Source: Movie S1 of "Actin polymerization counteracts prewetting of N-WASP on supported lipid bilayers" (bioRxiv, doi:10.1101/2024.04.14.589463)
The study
The authors work with purified proteins outside cells to study N-WASP, a member of the actin nucleation pathway found in the transient cortical condensates of the C. elegans oocyte. They film C. elegans N-WASP (called WSP-1) and human N-WASP, in bulk solution or on supported lipid bilayers, with or without actin and Arp2/3.

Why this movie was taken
It is part of the basic description of WSP-1 in bulk solution, with no adaptor proteins, crowding agents, actin or lipid bilayer. Full-length C. elegans WSP-1 (5 µM, made in insect cells) had its solubility tag (MBP) cut off just before the experiment, and KCl was lowered from the storage buffer (500 mM) to 150 mM. Green is WSP-1 itself, 10% of it labelled with a 488 dye; brighter means more protein. Single panel, one confocal plane close to the cover glass. Field of view 20 x 20 µm; no scale bar. The printed clock (h:min:s) runs from 0 to 2 h 29 min 30 s over 300 frames, about 30 s apart.

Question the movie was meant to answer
How is WSP-1 distributed in solution after the salt is lowered, and does that distribution change over time?

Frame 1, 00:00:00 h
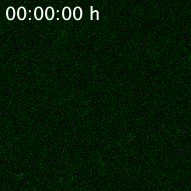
WSP-1 is the worm N-WASP, a multidomain switch that tells the Arp2/3 complex where to nucleate branched actin. From work on N-WASP proteins, its C-terminal VCA region binds actin monomers and Arp2/3 but is held back by intramolecular contacts until Cdc42 and PIP2 release it, while a flexible proline-rich stretch binds SH3 adaptors such as Nck. Those multivalent contacts help N-WASP cluster at membranes. Here every partner is missing, so the experiment asks what WSP-1 does through contacts with itself alone. Two restraints have just been lifted: the solubilising MBP tag is cut off, and KCl falls from 500 to 150 mM, which should weaken the screening of attractions between charged regions, such as the basic segment and the acidic tail.

At clock zero WSP-1 is still essentially dispersed. Its signal is weak and nearly even across the field, without any sharply bounded, protein-rich body. A few slightly brighter hazy patches barely exceed the noise; they could be small assemblies, out-of-focus material or chance, and one frame cannot decide. Clusters below the resolution limit would also look uniform. If 5 µM exceeds the saturation concentration at this salt, WSP-1 should begin to collect into dense bodies; if not, it should stay dispersed.

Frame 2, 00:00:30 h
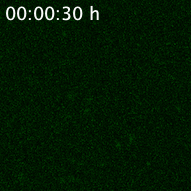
WSP-1 stays overwhelmingly dispersed over these 30 s: its signal is still weak and nearly even, and no sharply bounded dense body has formed. However, several of the faint patches from clock zero reappear in about the same places, which weakens chance noise as their explanation, though it does not show that protein is accumulating there.

A freely suspended 100 nm particle in water would typically diffuse many micrometres in this time, so these patches are probably held at or near the cover glass. They could be small WSP-1 assemblies that have settled and stuck, or simply protein adsorbed to uneven glass. A few other faint spots, more distinct now than before, are too close to the flicker to count as newly formed.

So lowering the salt has not yet produced visible phase separation. Nucleation may still be under way below the resolution limit; growth of these spots in later frames would support that.

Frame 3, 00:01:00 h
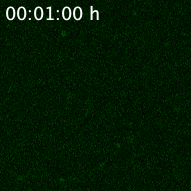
WSP-1 remains mostly dispersed a minute into the recording: the signal between the patches is still low and even, with no sharply bounded dense body. What has firmed up is the case for surface-held protein. Most of the faint patches recur within a few tenths of a micrometre of where they were 30 s ago, including the close pair below the centre, so they are real, immobile features at or near the glass.

One patch in the upper part of the field, and perhaps another near the lower edge, look slightly brighter. That could mean WSP-1 is adding from solution to small, stuck assemblies, but the difference is close to the frame-to-frame flicker and does not yet establish growth. Fixed position also does not separate nascent condensates from adsorbed protein or small aggregates. If dense-phase growth has begun, it is still too slight to visibly deplete the surrounding solution.

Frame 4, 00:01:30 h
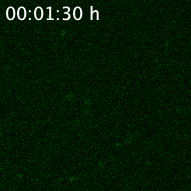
WSP-1 is still mostly dispersed at 90 s, and no patch has become a compact, sharply bounded dense body. The surface-held patches persist: the one in the upper field, the close pair below the centre and several fainter ones recur in place. Those near the middle look slightly more distinct, but no more than the flicker allows.

The hint of growth noted at one minute has weakened. The upper patch is no brighter now, and near the lower edge the strongest signal lies about 1 µm to one side of the spot that stood out before, more likely flicker between neighbouring weak patches than one assembly moving.

Any net addition of WSP-1 to these sites is therefore too slow to see over 30 s. They may be small assemblies gaining protein slowly, or simply adsorbed protein that will not grow; only a sustained rise would favour the first. The nearly even signal between them still gives no sign of depletion.

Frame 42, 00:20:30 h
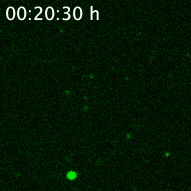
WSP-1 now forms at least one compact, protein-rich body of about 1 µm, with no partner protein present, so contacts between WSP-1 molecules are probably sufficient. It was absent at 6:00 and full-sized at 6:30, nearly 1 µm from the faint patches near the lower edge, which stayed visible beside it. Growth from nothing to 1 µm in 30 s, followed by no visible growth, is hard to explain in place, so it most likely assembled above and settled into the focal plane. It kept its position until 10:30, then slid about half a micrometre by 11:00 while the patches stayed put, which suggests a loose hold on the glass at first. Its roundness fits a liquid-like condensate, but only fusion or internal exchange would test fluidity.

Small assemblies are also collecting at the surface. One existing patch strengthened gradually until about 14:00, and new spots appeared near the centre by 14:00 and at lower right by 16:00, while the upper patch and some others faded. Capture from solution and local growth are both plausible. The slightly darker surroundings could reflect depletion, bleaching or focus drift.

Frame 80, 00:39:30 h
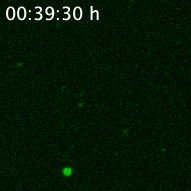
WSP-1 assembly has not visibly advanced over these 19 minutes. The single condensate stays round and just under 1 µm wide, and no second one has joined it. It and the surviving surface patches all shift by about 0.6 µm in the same direction, so this is drift of the sample, not movement of the protein. Since the condensate now nearly keeps its place among the patches, it is probably held more firmly at the glass than its earlier slide suggested.

Most of the small assemblies have weakened or been lost from view, although a faint new spot at upper left arrives within 30 s at 35:30 and persists, which favours capture over local growth. If the patches were dissolving to feed the condensate (Ostwald ripening), it should gain protein, but it dims steadily through the interval and loses about a quarter of its signal without growing. Shared fading is more simply explained by bleaching or focus drift, though slow loss of WSP-1 remains possible. The lack of growth suggests that little excess protein is reaching this condensate, whether because the solution is near saturation or because exchange is slow.

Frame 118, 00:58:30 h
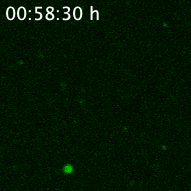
WSP-1 is still delivering small assemblies to the surface, but the one large condensate is not gaining from it. A new spot near the upper-left patch is absent at 40:30 and near its brightest at 41:00, then slowly weakens. Another, in the upper right, is absent at 48:30 and at full brightness at 49:00; it persists without sustained growth. Arrival within 30 s in both cases favours capture of assemblies preformed in solution. Since neither spot keeps brightening, the surface is probably not strongly promoting further assembly.

The condensate remains round and close to 0.9 µm wide, with no visible fusion. Its core dims by about a fifth, while the older patches, taken together, hold nearly steady. Uniform bleaching should fade both alike unless small assemblies renew their protein faster, so a small change of focus or slow loss from the condensate is as plausible. It and the older patches shift together by about 0.3 µm, again sample drift. WSP-1 therefore keeps a large dispersed pool alongside sparse assemblies, with little sign of coarsening.

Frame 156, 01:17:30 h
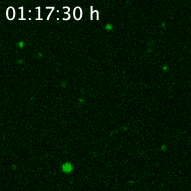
WSP-1 assemblies are now reaching the surface faster and brighter than before, although three events are too few to fix a rate. A compact body of roughly 0.6 µm, in the upper field, is absent at 1:10:00 and full-sized at 1:10:30. A smaller one on the right follows at 1:13:00, and another at upper left at 1:15:00, each appearing within 30 s. All three keep their places without clear growth and land where no strong patch stood, which favours capture of bodies preformed in solution over local growth.

A slightly dense body this small would probably sink only a micrometre or so per minute, so late arrival could reflect slow settling from above as well as continuing assembly. Assembly therefore need not have stalled during the quiet hour: counts at the glass lag behind events in the bulk.

The large condensate dims until about 1:06:00, then recovers, ending slightly wider and about a tenth brighter at its core than at the start of the interval. No fusion is visible; a small focus change explains this as well as modest protein uptake does.

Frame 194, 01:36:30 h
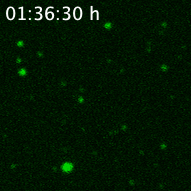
WSP-1 is still delivering sizeable assemblies to the surface more than 80 minutes after the salt drop. A compact body of about 0.7 µm, in the upper-left group, is absent at 1:21:00 and full-sized at 1:21:30, at a spot with no visible precursor. It shifts by about a quarter of a micrometre over the next few minutes, then holds its place without clear growth until about 1:30:00, which fits capture of a body preformed in solution that then found a firmer hold.

Surface-held assemblies are also brightening: the patch just above this newcomer and the one near the centre roughly double, mainly after 1:27:00, and the large condensate brightens and widens slightly too. Slow WSP-1 uptake, or merging with bodies too small to see, could do this, but a shift of focus toward the assemblies would explain why so many rise together. Recovery of older bodies argues against bleaching as the only cause of the earlier fading, since bleaching would not reverse without fresh labelled protein entering.

Neighbours about 1.2 µm apart remain separate, probably because the glass holds them, so their failure to fuse says little about fluidity.

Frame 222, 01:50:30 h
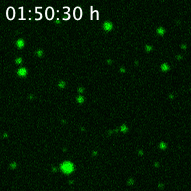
WSP-1 assemblies now join at the surface and round up, the first direct sign that their contents can flow. In the upper right, a compact body and a fainter patch are separate until 1:46:30; at 1:47:00 they form one elongated body, and by 1:47:30 a single nearly round one sits at the fainter partner's site, about 0.7 µm from where the brighter one had been. The brighter body was probably the less firmly held. A faint pair nearby does the same: separate at 1:44:30, one elongated body at 1:45:00 and a compact spot at 1:45:30. Two such sequences, each passing through a stretched shape, fit coalescence much better than loss of one partner and fresh capture, and relaxation within about 30 s implies liquid-like contents.

Almost everything else brightens in place through the interval, by about two- to fourfold, with the smallest bodies gaining most in proportion, and the large condensate widens to about 1.3 µm. Such synchrony across assemblies of all sizes still points to focus moving toward them, but WSP-1 uptake may contribute. Few sites are clearly new, so capture has not obviously accelerated.

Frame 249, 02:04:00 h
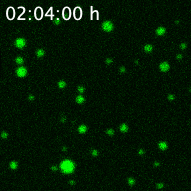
WSP-1 assemblies at the surface are still growing by abrupt steps, now at sites that already hold protein. Below the centre, a faint patch at 1:53:00 is replaced by a bright, compact body of about 0.7 µm at 1:53:30, which then holds its place. So sudden a gain on an existing patch favours a preformed body landing there and joining it, although chance overlap is possible. In the same 30 s a nearby faint pair, about 0.7 µm apart, becomes one brighter spot, probably another coalescence, though no intermediate shape was caught. A third step comes at lower left, where a body gains more than a third of its signal at about 2:00:30 with no visible neighbour lost, so it probably took in a body from above the focal plane.

The other assemblies all brighten gradually, the faintest roughly doubling and the brightest gaining 5 to 20%, and the large condensate reaches about 1.4 µm. No small patch is shrinking, so large bodies do not appear to feed on small ones. Because every site rises together, focus drift and uptake of WSP-1 from solution cannot be told apart here. The solution signal falls slightly, compatible with depletion but also with bleaching.

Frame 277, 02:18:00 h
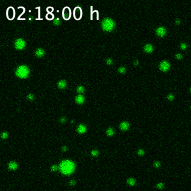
WSP-1 bodies are coarsening by coalescence, and this interval catches one in the act. In the upper-left group, a body of about 0.8 µm stays beside one of about 1.2 µm until 2:14:30. At 2:15:00 the two are in contact, and at 2:15:30 a single round body of about 1.4 µm remains at the larger partner's site, close to the size expected if their protein was pooled. Rounding within about 30 s indicates liquid-like contents even at this age. The larger partner was probably better anchored, and the glass had only delayed fusion of these neighbours, perhaps until growth brought their edges together.

Not every body is held for good. At lower right, a body of about 0.8 µm is in place at 2:09:00 and gone without trace at 2:09:30, with no neighbour gaining, so it most likely came off the glass and left the focal plane. In the upper field, another gains almost half its signal at 2:05:00 with no visible partner, which fits capture from above.

The large condensate widens slightly to about 1.5 µm, yet the small body beside it persists, as does the close pair near the centre. Since small bodies generally are not shrinking, Ostwald ripening is not evident.

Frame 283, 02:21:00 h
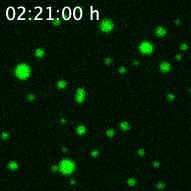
WSP-1 bodies are fusing and rounding up as liquids do, now in larger partners. In the upper-left group, bodies of about 1.2 and 1.4 µm are separate at 2:20:00. By 2:20:30 the smaller has left its site and the larger is stretched toward it. By 2:21:00 one nearly round body of about 1.7 µm remains, the size expected if their volumes were pooled. Relaxation within about 30 s implies that WSP-1 molecules still rearrange, probably driven by surface tension. The smaller body crossed a gap of roughly 1.6 µm, easily covered by diffusion once it came loose, so anchoring delays fusion but does not prevent it even between well-separated neighbours.

The close pair near the centre, still separate at 2:20:30, is now one elongated body, fusion caught before rounding. In the upper right, a body of about 0.85 µm abruptly reaches about 1.45 µm between 2:20:30 and 2:21:00 without any visible neighbour being lost, so it probably took in a body from above the focal plane, one that must itself have been about 1.3 µm wide. The large condensate barely changes, so growth here is by mergers.

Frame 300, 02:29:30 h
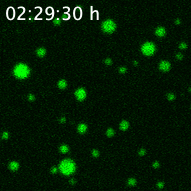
WSP-1 bodies still fuse, round up and arrive from solution at the end of the recording. The fused pair near the centre does most of its rounding within 30 s: its length falls from about 1.7 times its width at 2:21:00 to about 1.3 times at 2:21:30, as fast as the upper-left merger. A slight elongation then lingers, declining to about 1.15 times by the end. The dense phase therefore flows readily, and the slow tail is probably adhesion to the glass holding the last of the shape, though a more viscous interior is not excluded.

A preformed body is now caught on its way. At 2:22:00 one of about 0.75 µm appears below the large condensate's small neighbour and is gone 30 s later. At 2:22:30 a body of about the same size replaces the faint patch above the large condensate, 3.4 µm away, and then holds its place. They are probably the same droplet, since diffusion could cover that distance in 30 s, though the path was not seen.

The upper-right body, displaced by about 0.3 µm at 2:21:00, is back at its original site by 2:21:30, consistent with a held body having absorbed one from above. Yet the small neighbour beside the large condensate stays separate.

Overall, WSP-1 passes from nearly uniform solution to sparse droplets without partners, coarsening mainly by delivery from solution and coalescence.

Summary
WSP-1 molecules probably attract one another once MBP is removed and salt falls, so the protein separates from solution without actin, Arp2/3 or adaptors. Through 1:30 WSP-1 looks nearly uniform, with faint patches fixed near the glass. One round body of about 1 µm appears within 30 s at 6:30, and only small spots join it for the next hour. Compact bodies then arrive abruptly, each within 30 s (1:10:30, 1:13:00, 1:15:00, 1:21:30), apparently preformed in solution; one is caught free at 2:22:00, probably just before it lands. From about 1:30:00 to 2:05:00 all tracked sites brighten together. About 35 bodies are plain by 2:04:00, but most stand where faint patches already were, so their number rises less than it seems. Pairs join and largely round up within about 30 s (1:45:00, 1:47:00, 2:15:00, 2:20:30, 2:21:00), and where their sizes could be compared the product fits pooled volume, so the dense phase is liquid-like. At 2:29:30 the largest bodies are about 1.7 µm wide. Capture and coalescence are clear; gradual uptake is possible, but focus drift could produce the same shared brightening.

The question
WSP-1 goes from a nearly even distribution (0:00:00 to 0:01:30) to round, protein-rich bodies within a dim solution, and these become brighter and larger, with several clear newcomers (1:17:30, 2:04:00, 2:29:30). The movie answers clearly that the distribution is uneven and changes over time. Fusion and rounding are seen from 1:45:00 on, most clearly from 2:20:00 to 2:21:00.

It answers only partly when and where condensation occurs. A single plane near the glass records settling and focus changes as well as assembly; in the group's companion bulk movie with actin, a blurred droplet above the plane comes into sharp focus within 10 s. The protein left in solution cannot be measured reliably. Without a high-salt or MBP-uncut control, the movie alone cannot show which change triggered condensation.

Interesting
1. After a shared drift of about 1.3 µm is removed, 22 of the 35 bodies at 2:04:00 sit on patches already present in the first six minutes, against about two expected by chance. WSP-1 stuck to the glass may seed or hold droplets, while the abrupt, bright arrivals mostly land elsewhere. I am confident of the match, but not of its cause: the patches could be small droplets that were out of focus early on. Z-stacks with focus lock and passivated glass would test this.

2. The fused pair near the centre does most of its rounding in 30 s but keeps a slight elongation for minutes, while the upper-left bodies become round at once. Adhesion probably holds the last of the shape, though internal viscosity could contribute. The fast phase is clear; the residual elongation is small and rests on one body. FRAP and fusion assays away from glass, at several ages, would separate the two.

3. Holding by the glass is uneven. A body of about 0.8 µm at lower right leaves between 2:09:00 and 2:09:30, whereas the small body beside the largest condensate neither fuses nor visibly shrinks by 2:29:30. I am sure of both observations and unsure why. Anchoring, slow exchange or continuing supply could preserve the small one. Two-colour exchange, and imaging after soluble WSP-1 is diluted, would help.

